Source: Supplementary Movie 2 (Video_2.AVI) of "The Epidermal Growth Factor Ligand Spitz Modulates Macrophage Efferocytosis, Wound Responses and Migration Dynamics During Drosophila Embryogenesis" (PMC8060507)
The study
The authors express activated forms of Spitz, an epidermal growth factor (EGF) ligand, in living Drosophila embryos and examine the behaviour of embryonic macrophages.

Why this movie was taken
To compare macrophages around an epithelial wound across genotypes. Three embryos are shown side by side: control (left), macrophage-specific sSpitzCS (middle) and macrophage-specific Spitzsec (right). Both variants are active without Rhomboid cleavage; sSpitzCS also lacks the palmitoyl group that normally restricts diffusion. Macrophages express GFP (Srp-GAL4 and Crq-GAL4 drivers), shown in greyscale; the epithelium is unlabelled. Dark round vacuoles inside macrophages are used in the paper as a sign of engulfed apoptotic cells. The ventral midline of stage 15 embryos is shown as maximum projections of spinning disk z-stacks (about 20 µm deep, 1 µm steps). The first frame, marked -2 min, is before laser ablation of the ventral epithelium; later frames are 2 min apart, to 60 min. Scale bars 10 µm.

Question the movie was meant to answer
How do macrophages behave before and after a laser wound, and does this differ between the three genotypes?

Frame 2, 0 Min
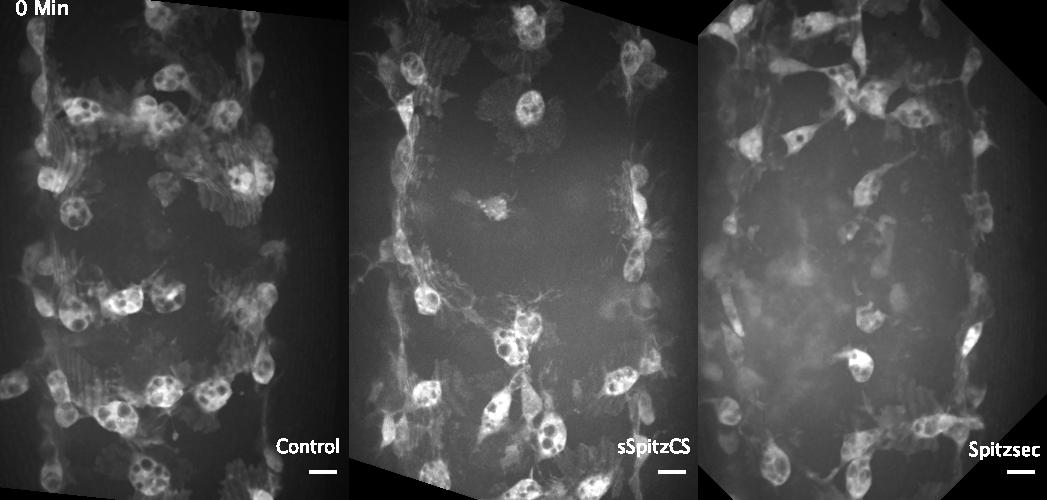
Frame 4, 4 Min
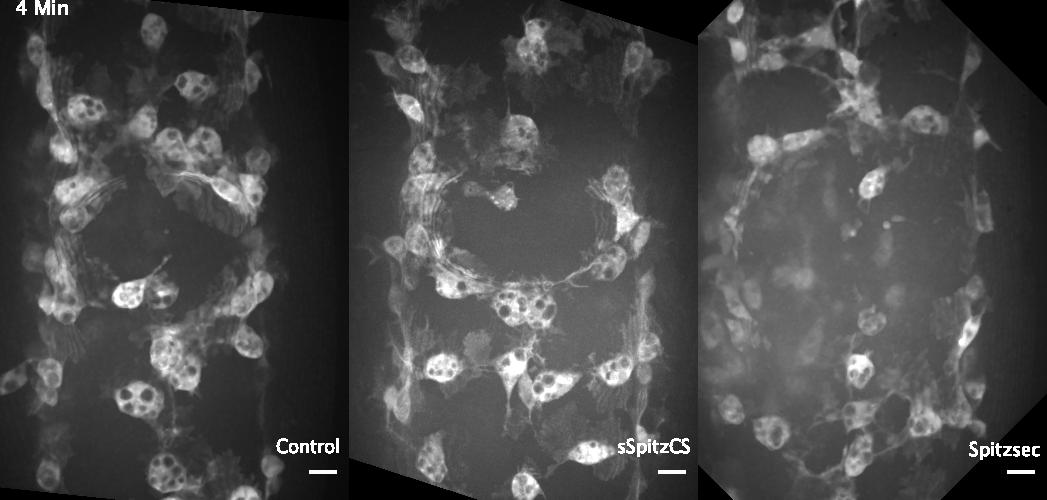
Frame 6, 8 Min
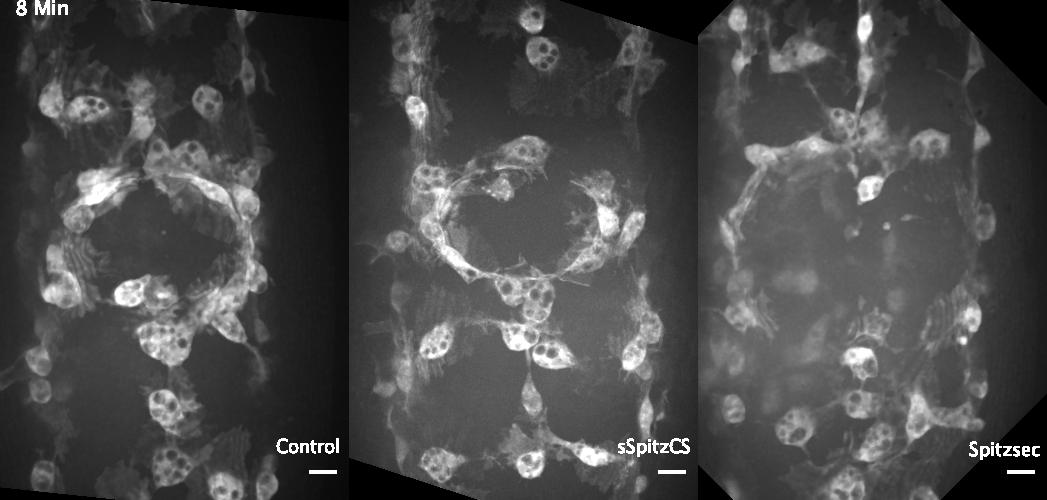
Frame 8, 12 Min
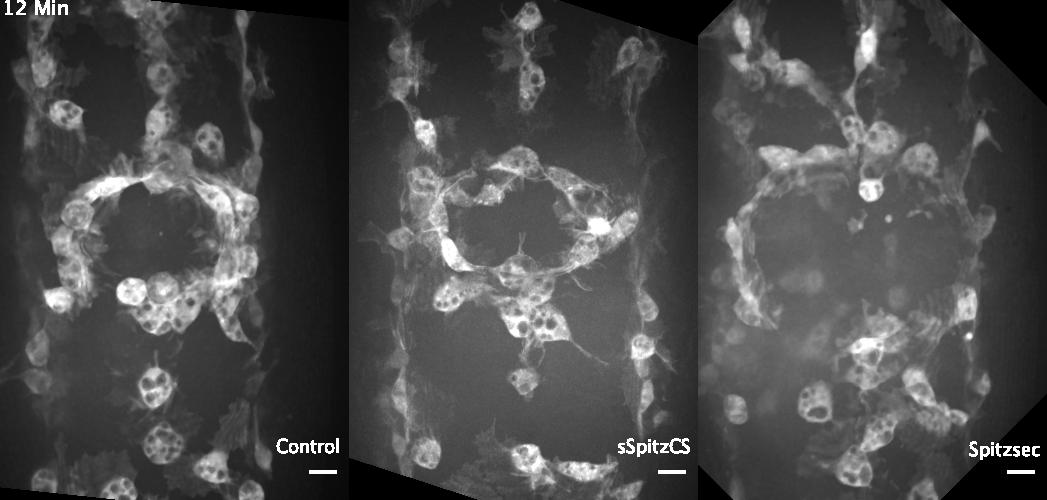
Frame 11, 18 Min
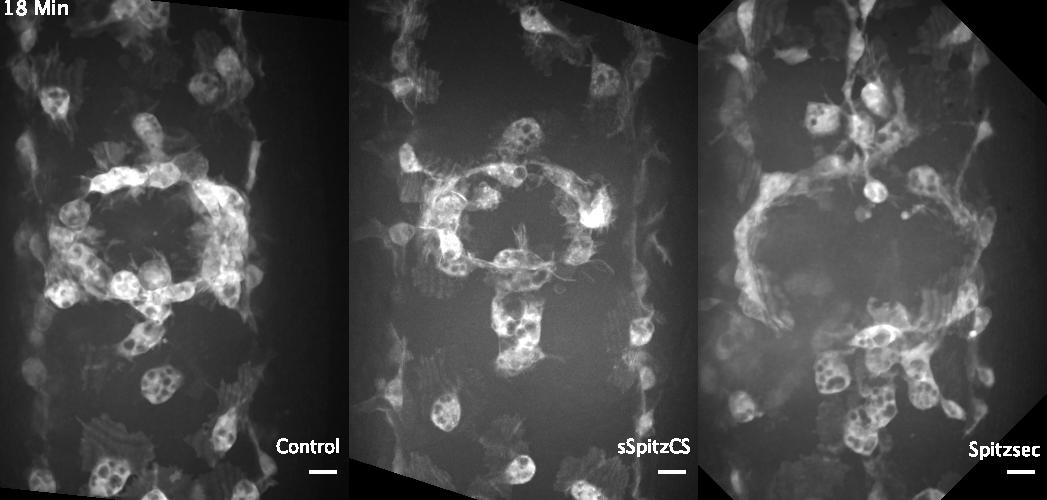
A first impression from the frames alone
A margin macrophage loses its vacuole pattern, becomes a smooth sphere and stays in place for an hour. Seen: at 0-6 min this body has dark spaces and a bright internal streak. By about 10-14 min it is a smooth, hazy sphere with little vacuole contrast. It then keeps nearly the same place on the inner lower rim while neighbours crawl past, and one leaves to cross the wound. At about 52-60 min it is a translucent ball with a bright internal cap or patch. Inference: it may be a laser-injured macrophage that swelled and died in place, or a corpse held or slowly engulfed by neighbours. If so, arriving macrophages tolerated or slowly processed a dying macrophage at the wound for nearly an hour. A rounded, healthy, tightly docked cell is the main alternative. The notes call it only a rounded cell and do not follow its fate.

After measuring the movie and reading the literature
One wound-edge macrophage rounds up and stays put
In one wounded control fly embryo, a single immune cell loses its spotted look for about half an hour, partly regains internal structure, and stays as a ball on the wound edge throughout; whether it is alive or dying cannot be told from this movie.

What the movie cannot settle comes first: without z-slices, a death dye or a two-colour mosaic, the fate of this cell is untested. The case is one cell in one control embryo.

The first reader saw a macrophage on the lower wound rim lose its vacuoles, become a smooth ball and sit there for an hour. The body is real and is followed by eye in 31 of 31 post-wound frames. Its loss of pattern is also real. Absolute internal contrast falls from 31 to 13 grey levels by 20-22 min because the dark spaces fill in while bright parts stay equally bright, and the cell is not saturated. Three parts need correcting. The smooth phase is temporary: internal structure partly returns from about 34 min, in a different form from the starting vacuoles. The cell is about 13 um across at start, in the smooth phase and at the end, and keeps its GFP. It moves about 24 um, mostly with the ring.

I first argued that lost contrast cannot mean death because the bright neighbour lost contrast too and then crawled into the wound. That check failed: the neighbour is up to 35% saturated and still shows vacuoles. A second margin cell lost relative contrast, but its absolute contrast did not fall after wounding. So 0 of 2 comparators clearly repeats the change. Nor can a broad lamella explain the upper half of the ball at 10-16 min, since the tissue just outside is dark. A thicker, rounder cell body in projection still could, but this is inference.

A living, docked macrophage handling cargo remains the best reading (about 50%): structure returns, size and GFP are kept, another margin cell also stayed put for 46 min, and the same laboratory reports that macrophages rarely leave control wounds within an hour, with no evidence of death there (PMC6516643). An injured or dying macrophage is close behind (about 35%): it was at the wound edge at time zero with a bright internal streak, no later protrusion can be assigned to it, and it ends with a rim crescent and then a ring around a bright patch.

Figure 5A shows the same embryo at 60 min with the body visible but unmarked; the wound text counts responders only, and Supplementary Figures 1 and 2 show no wounds. The nearest related event is epithelial corpses persisting uneaten at wound edges (PMC11392819). What is left as new is a description of a single cell.

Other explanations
(a) Injured or dying macrophage held at the rim, perhaps cupped by neighbours: about 35%. For: at the wound edge at 0 min with a bright internal streak; real filling of dark spaces, not repeated in 2 of 2 comparators; stays spherical; rim crescent at f28-f30. Against: no swelling, shrinkage, fragmentation or net GFP loss; internal contrast returns.
(b) Late appearance is one large phagosome with GFP-positive cargo, or the body lies inside another macrophage: about 10%. For: ring with inner bright patch at f31-f32; single large-vacuole cells exist in sSpitzCS at f17 and Video_1. Against: cell boundaries are unresolved in projection.
(c) Different cells succeeding one another: about 5%. For: template match falls to 0.57-0.63 at f7-f8. Against: outline continuous by eye.
Pre-wound identity is unresolved: cells shift 17 um or more between f1 and f2.

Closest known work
Nearest: PMC6516643 (opened at passages; same laboratory and assay): no evidence that Drosophila macrophages die at wounds; macrophages rarely leave control wounds within 60 min. Same: hour-long retention. Differs: no single rounded cell with a changing interior is followed in the passages read.
PMC11392819 (opened at passages): ferroptosis-like epithelial corpses at wound edges are engaged fast but rarely internalised within 1 h. Same kind: rounded body handled slowly. Differs: epithelial, dye-marked; keyword search for macrophage death found no match.
PMC7612538 (opened at passages): wound macrophages take up necrotic debris, cleared in 30-60 min. Same: cargo changes at wounds. Differs: no persistent ball.
PMC10952863 (opened at passages): review; laser wounds entirely necrotic.
Left as new: only a description of one macrophage's transient smoothing and hour-long docking.

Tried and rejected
Rejected after checking: my own argument that contrast loss is shared by a neighbour that later crawls away; saturation (up to 35%) and visible vacuoles undercut it. Also rejected: overlay by a broad lamella as the cause for the upper half at f7-f10 (its f2 lamella reference box fell on empty background and was ignored, the f5 box gave 49-87).
Template tracking drifted up to about 8 px, so hand-placed centres were used. Global phase correlation gave near-zero drift, probably locked to static labels. Steepest-fall radius locked onto interior structure and was replaced by half-height radius. Ring box was clamped in y, so only x was used. A check printed nothing; rerun as a check. Swelling, net GFP loss and repeated frames: tested, not found. Searches for macrophages dying at wounds found no match.

